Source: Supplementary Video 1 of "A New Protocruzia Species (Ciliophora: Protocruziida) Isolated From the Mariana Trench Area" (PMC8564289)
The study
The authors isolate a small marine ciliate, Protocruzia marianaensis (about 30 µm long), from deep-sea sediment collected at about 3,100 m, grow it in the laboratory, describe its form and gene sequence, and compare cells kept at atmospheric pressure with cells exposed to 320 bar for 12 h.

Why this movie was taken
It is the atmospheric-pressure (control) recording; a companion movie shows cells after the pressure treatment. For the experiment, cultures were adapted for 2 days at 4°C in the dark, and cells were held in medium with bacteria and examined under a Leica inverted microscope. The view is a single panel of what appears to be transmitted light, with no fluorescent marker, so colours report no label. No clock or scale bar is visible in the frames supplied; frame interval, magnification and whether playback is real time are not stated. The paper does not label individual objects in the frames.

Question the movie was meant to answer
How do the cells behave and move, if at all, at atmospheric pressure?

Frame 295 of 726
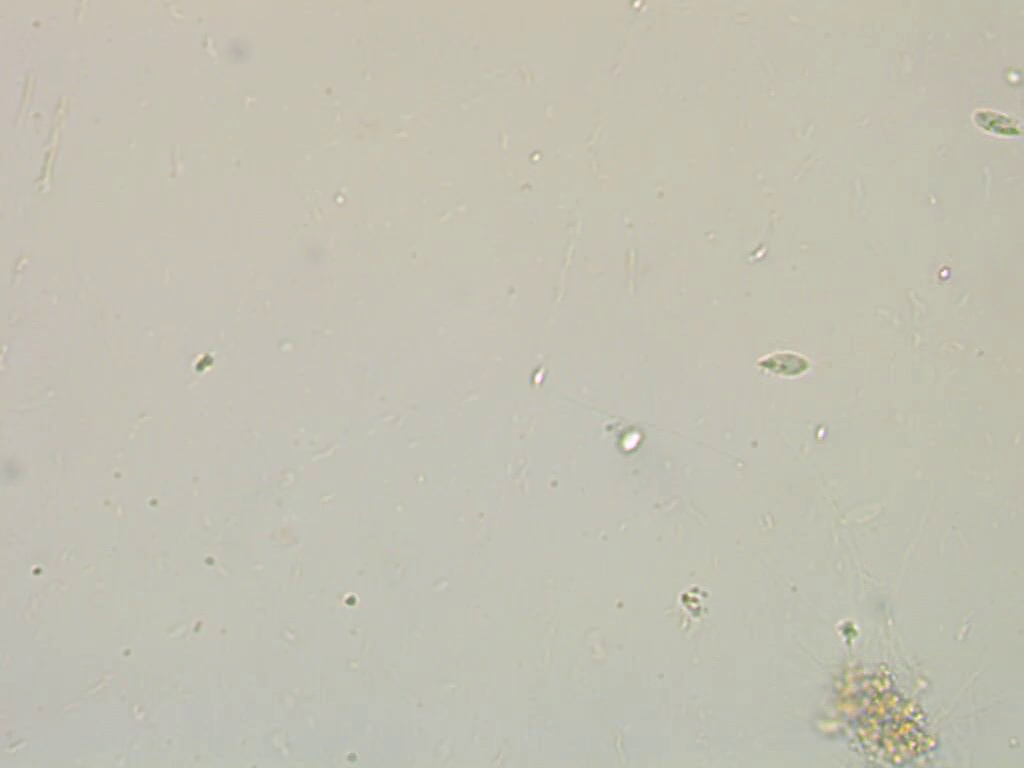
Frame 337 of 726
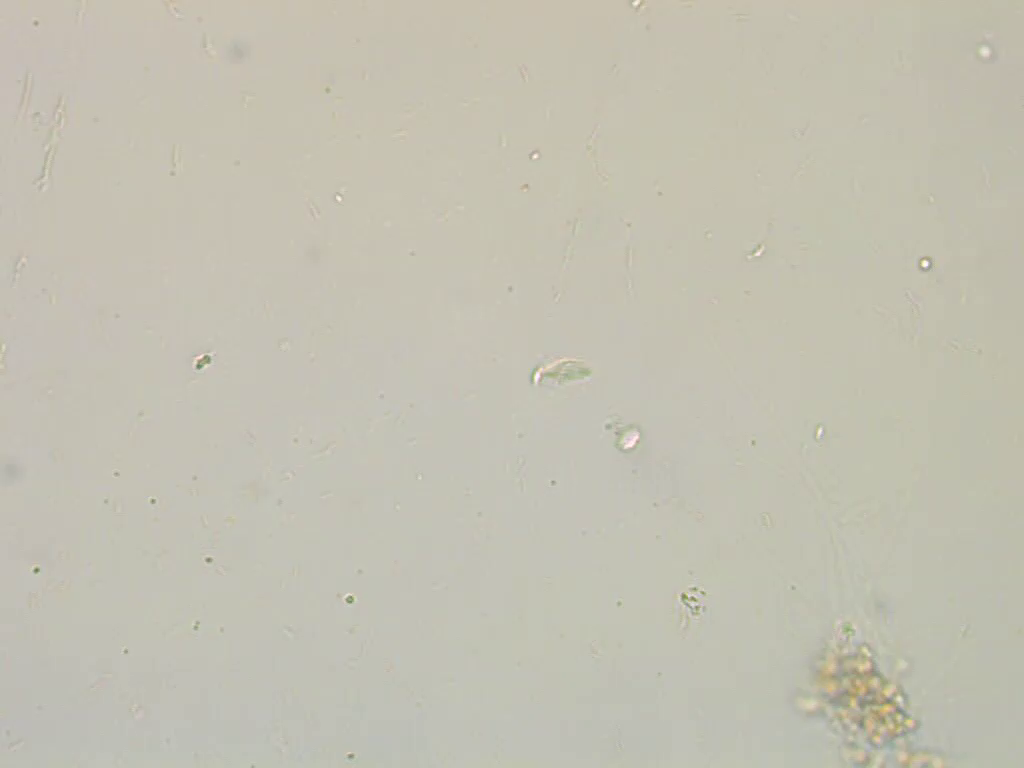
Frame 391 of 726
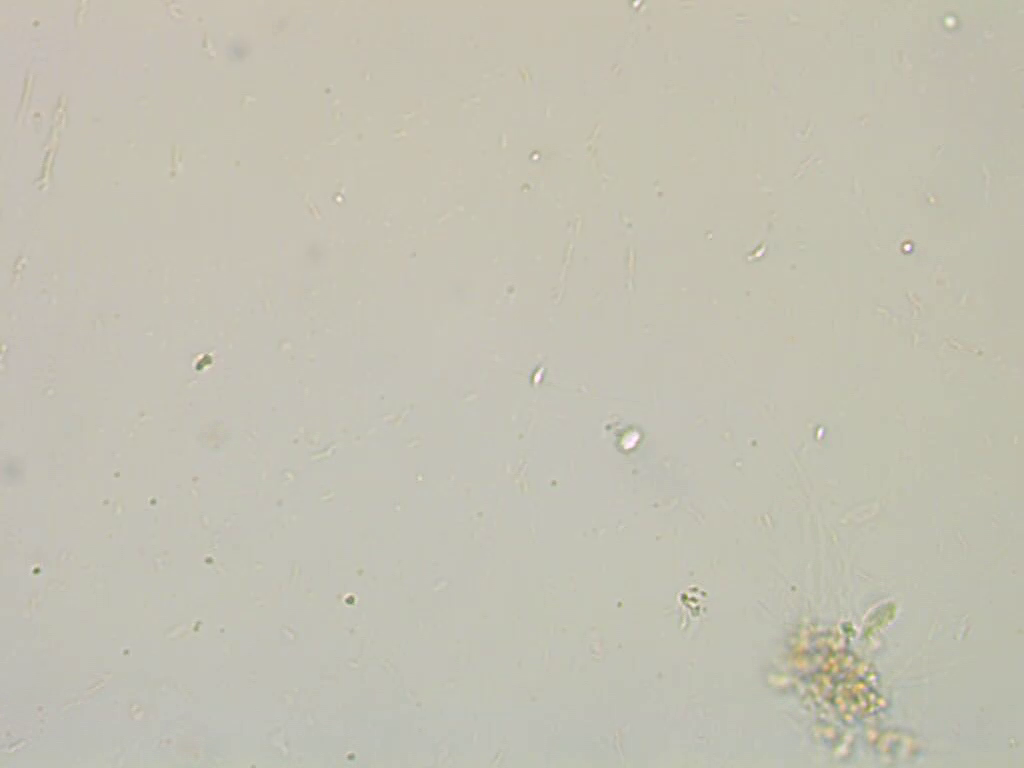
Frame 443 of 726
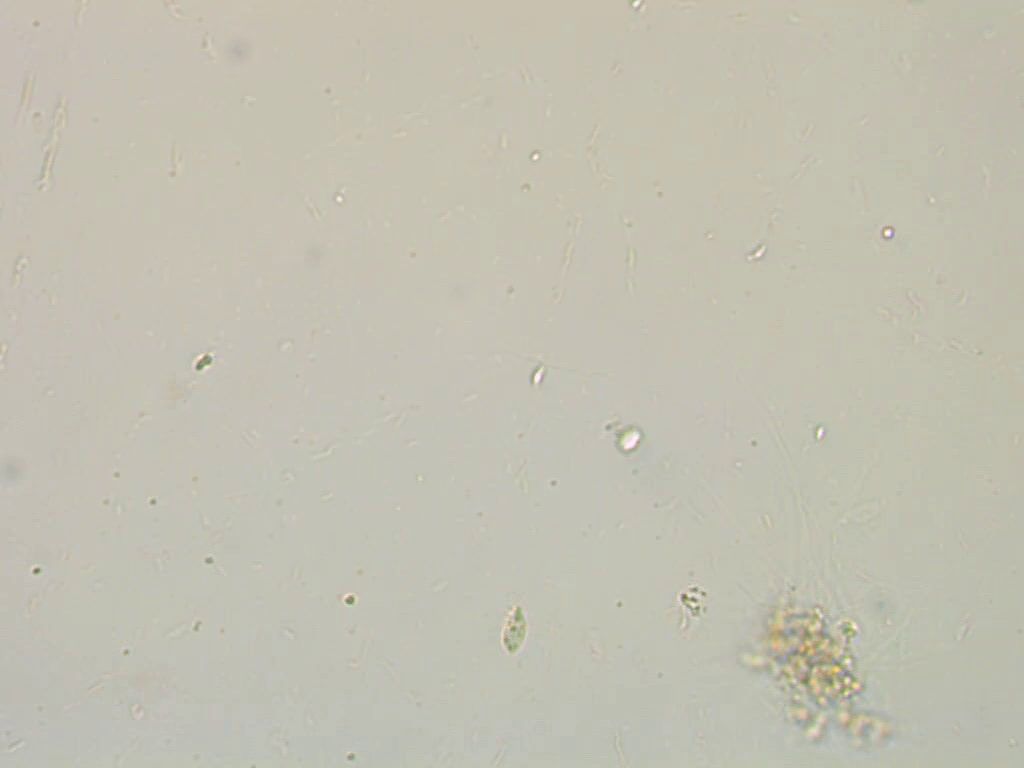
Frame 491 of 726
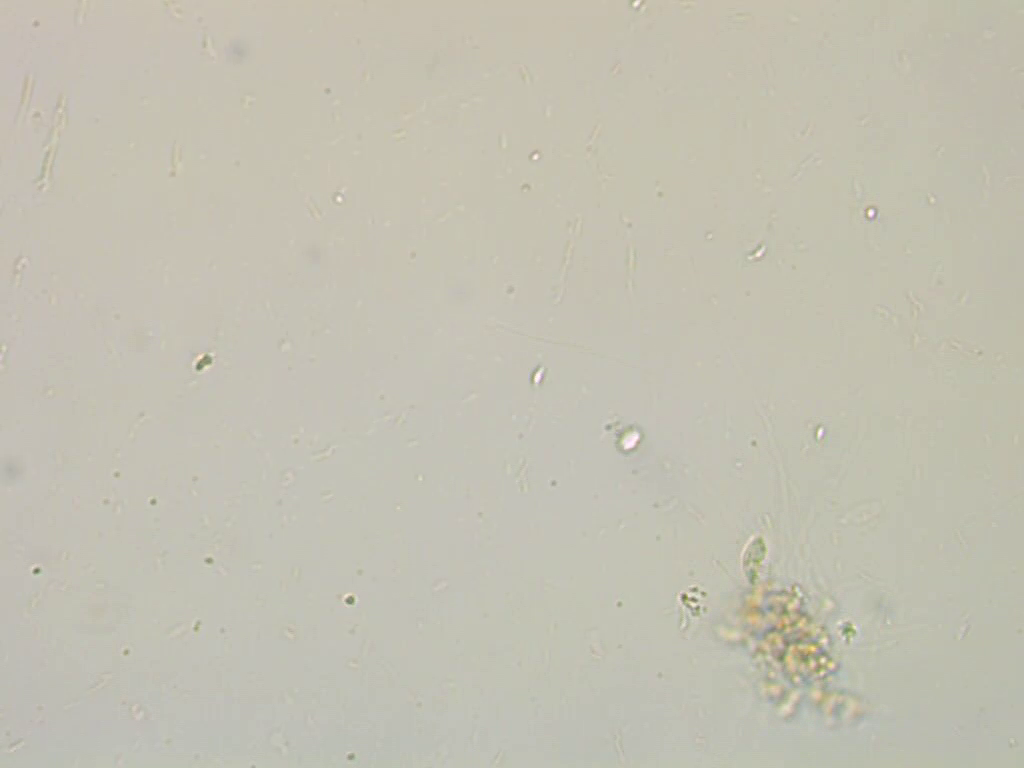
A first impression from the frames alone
Slow, sharp turns are one-handed and swing the cell away from its ciliary fringe, while fast arcs go both ways. Seen: near-halt pivots (about 219–229, 285–299, 369–375 and before 491) and milder slow turns (about 643–655) go clockwise as viewed. Cruising arcs also include a counterclockwise bend of about 80°. The fringe behind the pointed tip, where resolved, lies on the left flank. Established: ciliary apparatus is chiral, and Paramecium is reported to turn away from its oral side. Inference: there may be two steering modes, a bidirectional trim of the beat while cruising and a stereotyped one-sided loss of thrust during slow turns. Few cells and unknown identities limit the sample.

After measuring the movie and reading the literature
Ciliate's few slow pivots veer from its mouth
In one untreated recording, all four slow pivots of this small flattened deep-sea ciliate swing away from the side carrying its mouth cilia, but clockwise turning dominates at every speed, the authors already describe one-handed crawling, and one of two pressure-treated cells circles the other way while slow.

Protocruzia marianaensis is a flattened, drop-shaped ciliate with its feeding membranelles along one edge behind the tip. The first reader proposed that its slow sharp turns are one-handed, away from that fringe, while fast arcs go both ways, and inferred two steering modes.

The limits come first. Four of four slow pivots are clockwise, but they come from three tracks of unknown identity; the count could be chance (p = 0.125) and does not differ from the general clockwise bias (6 of 8 large faster events; Fisher p = 0.52). One of two pressure-treated cells nets 570 degrees counterclockwise while slow. The test that would settle it, many identified cells on both walls, cannot be run here.

What is seen is nevertheless clear. At frames 219-231, 285-301, 363-377 and 465-481 a slowing cell swings clockwise by about 50 to 180 degrees, once with a slight backward slip. The fringe is on its left flank in every sharp frame of these pivots, so it turns away from it. Three counterclockwise bends, in two tracks, all occur above 12 px/frame, the largest about 70 degrees, and the fringe is still on the left. The cell has therefore not flipped over; it bends toward its fringe. Other apparent slow counterclockwise turns are particle overlaps, blur or frame edges.

The two-mode reading is weaker. Mean turn rate climbs smoothly as speed drops (0.84, 1.48, 3.74, 6.0, 7.05 deg/frame), and clockwise turning prevails at cruising speed (37/50 and 23/30 samples). Six of eight tested tracks show turning rise as speed falls; two short ones do not. A graded bias away from the mouth side explains the control data more simply. Its cause is untested: neither ciliary beat, calcium nor wall contact was measured.

In the treated movie one cell loops clockwise through more than four turns, tightest when slow; the other goes the opposite way, apparently with the same face toward us, though that image test is weak. One cell cannot show a pressure effect.

The paper states that disturbed cells are 'rapidly crawling anticlockwise (based on the right lateral view)'. With the membranelles on the right in that view, this is the same turn away from the mouth. It reports no speed dependence, slow pivots or opposite bends. Jennings claimed the same aboral turn for Paramecium, in a reaction described as graded; a review says systematic measurements are lacking. This is a modest new case of known behaviour, partly in the source paper.

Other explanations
1. Two discrete steering modes (the reader's). For: all 3 CCW bends are fast and none of the 4 slow pivots is CCW. Against: graded speed-turn relation; CW bias at cruise; slow and fast events do not differ in sign (Fisher p = 0.52); treated T0 turns CCW while slow. About 0.12.
2. Sampling: one or two repeatedly seen individuals, no general handedness. For: 3 tracks supply the 4 pivots; p = 0.125; 1 of 2 treated cells goes the other way. Against: the authors' separate statement of handed crawling; 27/27 slow samples (not independent). About 0.17.
3. Face or wall flip sets the apparent sense. For: a handed mover on the opposite wall would reverse. Against: in the control the fringe stays left through CW pivots and CCW bends; in treated T0 the notch is on the left like T1 (outline bulge 0.74 +/- 0.11 vs 1.21 +/- 0.10 px), but the mirror test is weak (0.921 vs 0.916; 12/18 blocks). Excluded for the control bends, not firmly for T0. About 0.04.
4. Video or tracking artefact. Explains isolated CCW blips only; the pivots are plain by eye. About 0.02.

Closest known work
Nearest: PMC8564289 (opened), same species and movie, same handed sense stated for rapid crawling of disturbed cells. Left as new: the turn is tightest when slow, four slow pivots all away from the mouth side, three fast bends the other way, and one treated cell with reversed sense.
PMC8208649, Paramecium review (opened): Jennings' claim of always turning to the aboral side, a graded reaction, systematic measurements lacking. Same: turn away from the mouth. Differs: Paramecium revolves, so the viewed sense alternates.
PMC6284593, ciliates sliding on walls, and PMC3794946, Tetrahymena at the water-air interface (both opened at passages only): near-surface movement; the passages returned do not address turning sense.
PMC9946239, Paramecium model (abstract opening only).
Ten searches found no quantitative study of Protocruzia turning; the search covers open titles and abstracts only.

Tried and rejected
First tracking run returned nothing, rewritten. Left-right texture of averaged crops failed because the halo is oblique and image-fixed. Mirror template matching was inconclusive for most control tracks (1/2, 2/3, 1/2, 1/2, 0/2 blocks), and T1 as template cannot test itself; fringe side rests on sharp single frames read by eye, not blind. The body angle at f275 is a tracking glitch, but the f269-281 bend is real by eye. My earlier belief that no CCW bend neared 80 deg was wrong: it is about 70. Not possible here: counting individuals, true time scale, wall identity, ciliary beat, calcium.

